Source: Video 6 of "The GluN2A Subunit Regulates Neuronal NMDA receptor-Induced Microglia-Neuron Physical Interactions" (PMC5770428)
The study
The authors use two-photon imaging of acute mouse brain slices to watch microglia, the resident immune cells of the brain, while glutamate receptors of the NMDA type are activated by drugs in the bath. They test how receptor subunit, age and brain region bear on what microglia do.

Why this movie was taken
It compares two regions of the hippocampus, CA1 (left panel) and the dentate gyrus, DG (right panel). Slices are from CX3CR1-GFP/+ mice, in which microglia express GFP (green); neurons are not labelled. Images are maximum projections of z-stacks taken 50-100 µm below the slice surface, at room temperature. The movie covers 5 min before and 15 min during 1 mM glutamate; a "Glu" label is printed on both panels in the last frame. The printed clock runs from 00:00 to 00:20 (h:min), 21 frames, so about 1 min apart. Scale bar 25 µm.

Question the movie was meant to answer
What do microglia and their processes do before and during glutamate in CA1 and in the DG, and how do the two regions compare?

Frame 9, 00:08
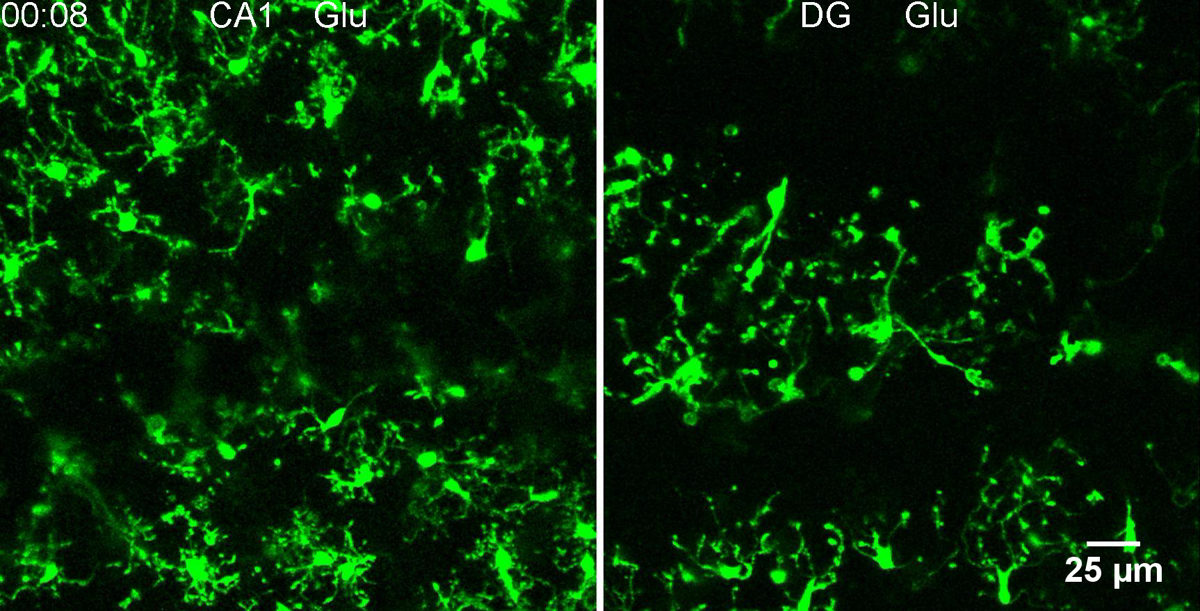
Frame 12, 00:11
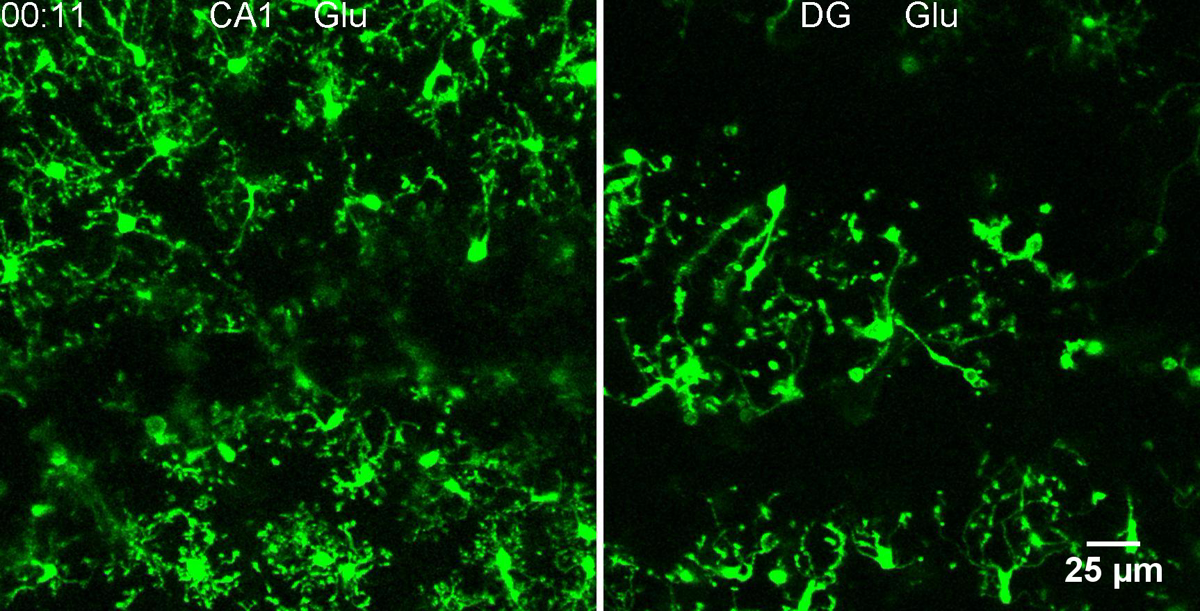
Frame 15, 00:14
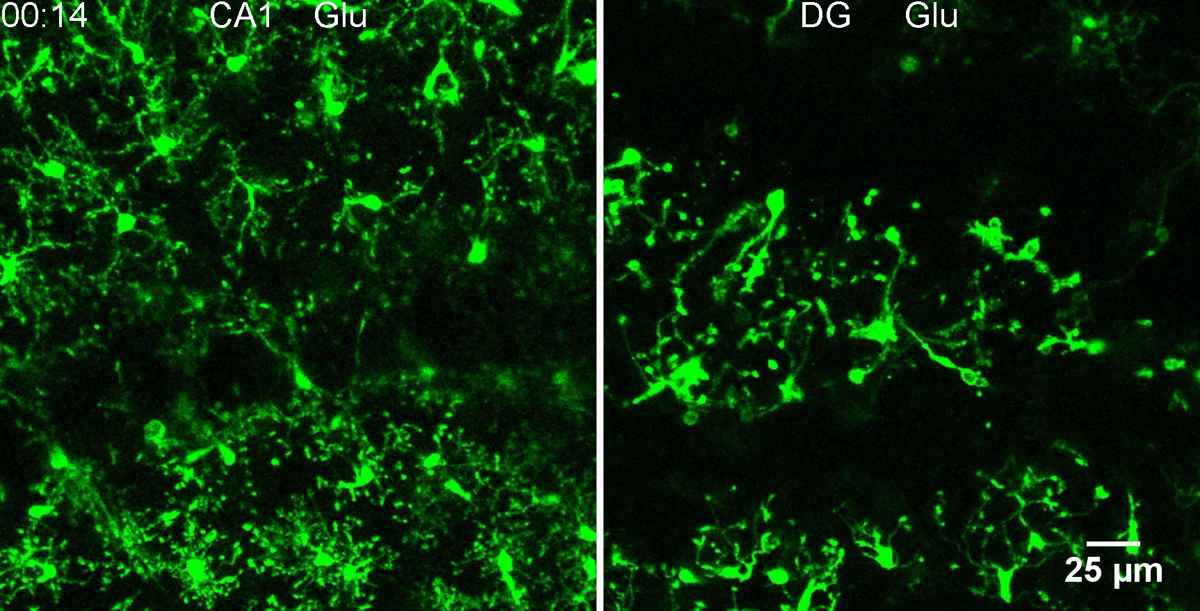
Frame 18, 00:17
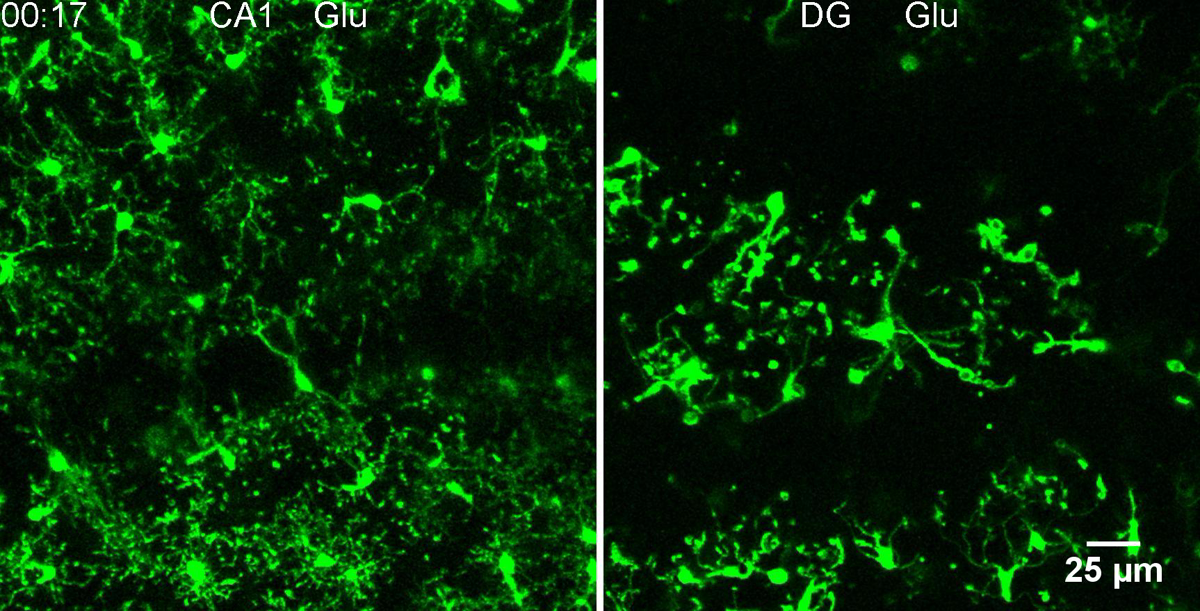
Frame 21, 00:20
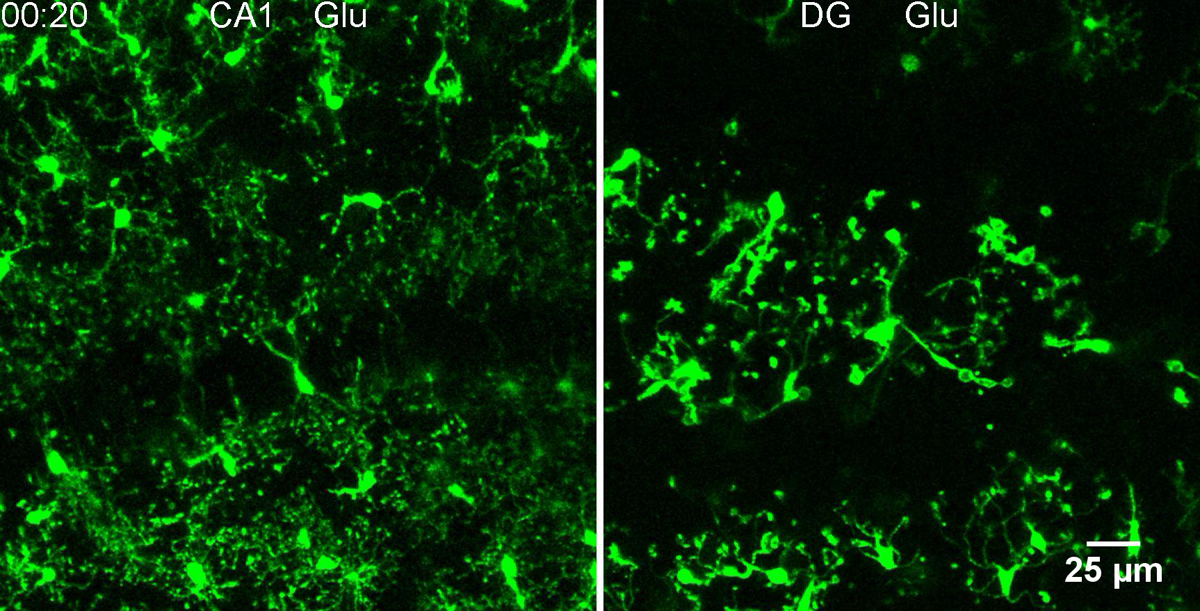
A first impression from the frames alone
CA1 microglia add fine tips across the field during glutamate, while DG microglia mainly remodel in place. Seen: from about 00:08 CA1 branch endings become knobbed tufts, then dense fields of fine tips. Counts in the notes put CA1 about 50% above baseline from 00:17, against about 14% in the DG at 00:20. DG trunks stay recognisable throughout. Known: in other slices, processes extend when activated neurons release ATP that P2Y12 detects. Inference: the regions may differ in neuronal release (for example receptor complement), in microglial sensing, or in baseline state. The DG cells already carry bulbs and rings at 00:00, so they may be partly pre-stimulated. One field per region and CA1 depth drift limit the claim.

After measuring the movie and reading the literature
Glutamate spreads microglial tips in CA1, not DG
In the two brain-slice fields compared here, glutamate made immune cells in hippocampal area CA1 add many fine tips while those in the dentate gyrus changed little, which is the result this movie was published to show.

During bath glutamate, microglia in the CA1 field turn branch endings into many small tips, and those in the DG field barely do. This holds in 2 of 2 movies that compare the regions, with one field per region in each. CA1 spots end near 1.45 times baseline and DG near 1.10. By tile, 13 of 23 CA1 tiles gain over 25%, against 3 of 15 in DG; under NMDA (Video 5) the counts are 15 of 24 and 5 of 20.

Two parts of the first reading fail. The gain is not across the whole CA1 field: the top row stays at 0.99. Nor is it fullest below the pyramidal layer: the relative peak is the dark cell-body band (3.53 in that row, 1.45 below). Fig. 4c plots a similar layer order under NMDA.

The main artefact is a one-frame focus or position jump in CA1 exactly at the Glu label. With frames after the jump as baseline, CA1 still gains 1.53 and DG 1.05, and Video 5 has no jump. Slow depth drift cannot be ruled out from projections. Some measures go the other way: bright and saturated CA1 area falls, and a first-frame Otsu index in the Video 5 cell-body band falls to 0.76 while spots rise 2.69. The gain is therefore in dim, fine structures, and area indices depend on threshold. The small DG gain does not exceed that of a P7 field (1.15), a published non-responder, so I do not call it a response.

Cause is untested here. There is no vehicle movie, no applied or measured ATP, and no subunit drug in DG. In one DG field, processes converge strongly on a laser burn, so a gross inability to extend is unlikely. Lower sensitivity to weak diffuse ATP is not excluded. Less release by DG neurons is the best inference, at about 60%. Bulbed endings are visible in DG before glutamate, but whether they blunt the response is unknown.

The contrast is the paper's own stated result. Fig. 5c,d, the Results text and the caption of this movie report extension in CA1 but not DG, 2.83 versus 0.99. The paper asks the same release-versus-sensing question and tests it by burn in Fig. 6. What it leaves out is small: the focal jump, the baseline DG bulbs and the tissue outside its cell-body regions. The finding is real but already published, so interest is low.

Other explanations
(1) CA1 focus or depth shift: real at frame 6, but the gain remains with a post-jump baseline and repeats without a step in Video 5; about 8% as main cause. (2) Weaker DG sensing of modest ATP: gross absence is excluded by the 1 DG burn field (paper: n = 4 slices); a graded deficit is untested; about 20%. (3) DG microglia already stimulated or damaged by slicing: bulbs at baseline favour it, the burn response opposes exhaustion; about 10%. (4) Fewer arbors near the DG granule layer: self-normalised counts reduce but do not remove this; about 10%. (5) A small slow DG response (1.10, 3 of 15 tiles): P7 CA1, a published non-responder, shows 1.15 and 4 of 17 tiles, so remodelling or drift is enough. (6) Display scaling: both panels saturate at somata; no brightness step explains the DG result, but absolute levels cannot be compared between panels.

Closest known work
PMC5770428 (source, opened) is the nearest: same movie, same contrast, replicated. What is left as new: only my whole-field counts, the note of a focal jump, and an unexplained small hilar gain. PMC5237828 (opened, passages): same group, 1 mM glutamate raises process convergence, vehicle does not; different read-out, no CA1-DG comparison in the passages read. PMC4881984 (opened, passages): NMDA-treated organotypic DG and kainate effects on DG microglial motility; hours to days, not acute extension. PMC6498419 (opened, passages): ATP-pipette motility in CA1; no DG comparison seen. PMC4122797, an id guessed for Eyo 2014, was unavailable; that paper was not read.

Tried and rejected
Drift as sole cause: rejected by the post-jump baseline (1.53 vs 1.05) and by step-free Video 5. Raised DG motility: frame-to-frame r flat (0.941 to 0.942) while CA1 falls 0.97 to 0.95 and 1-month CA1 0.96 to 0.92; caution: P7 is also flat (0.94), and this measure mixes motility with sharpness. Copying the paper's area index: 2.3x for the CA1 band here but 0.76x in Video 5, so area indices depend on threshold and my hand-drawn ROI. Granule-band trends: too few spots (about 9-16) to use. Video 4 left (4 min NMDA) also gains 1.41 overall although the paper reports no cell-body-layer response there, so whole-field gain does not separate layers. Searches found no other acute CA1-DG comparison, but cover only titles and abstracts of open papers.

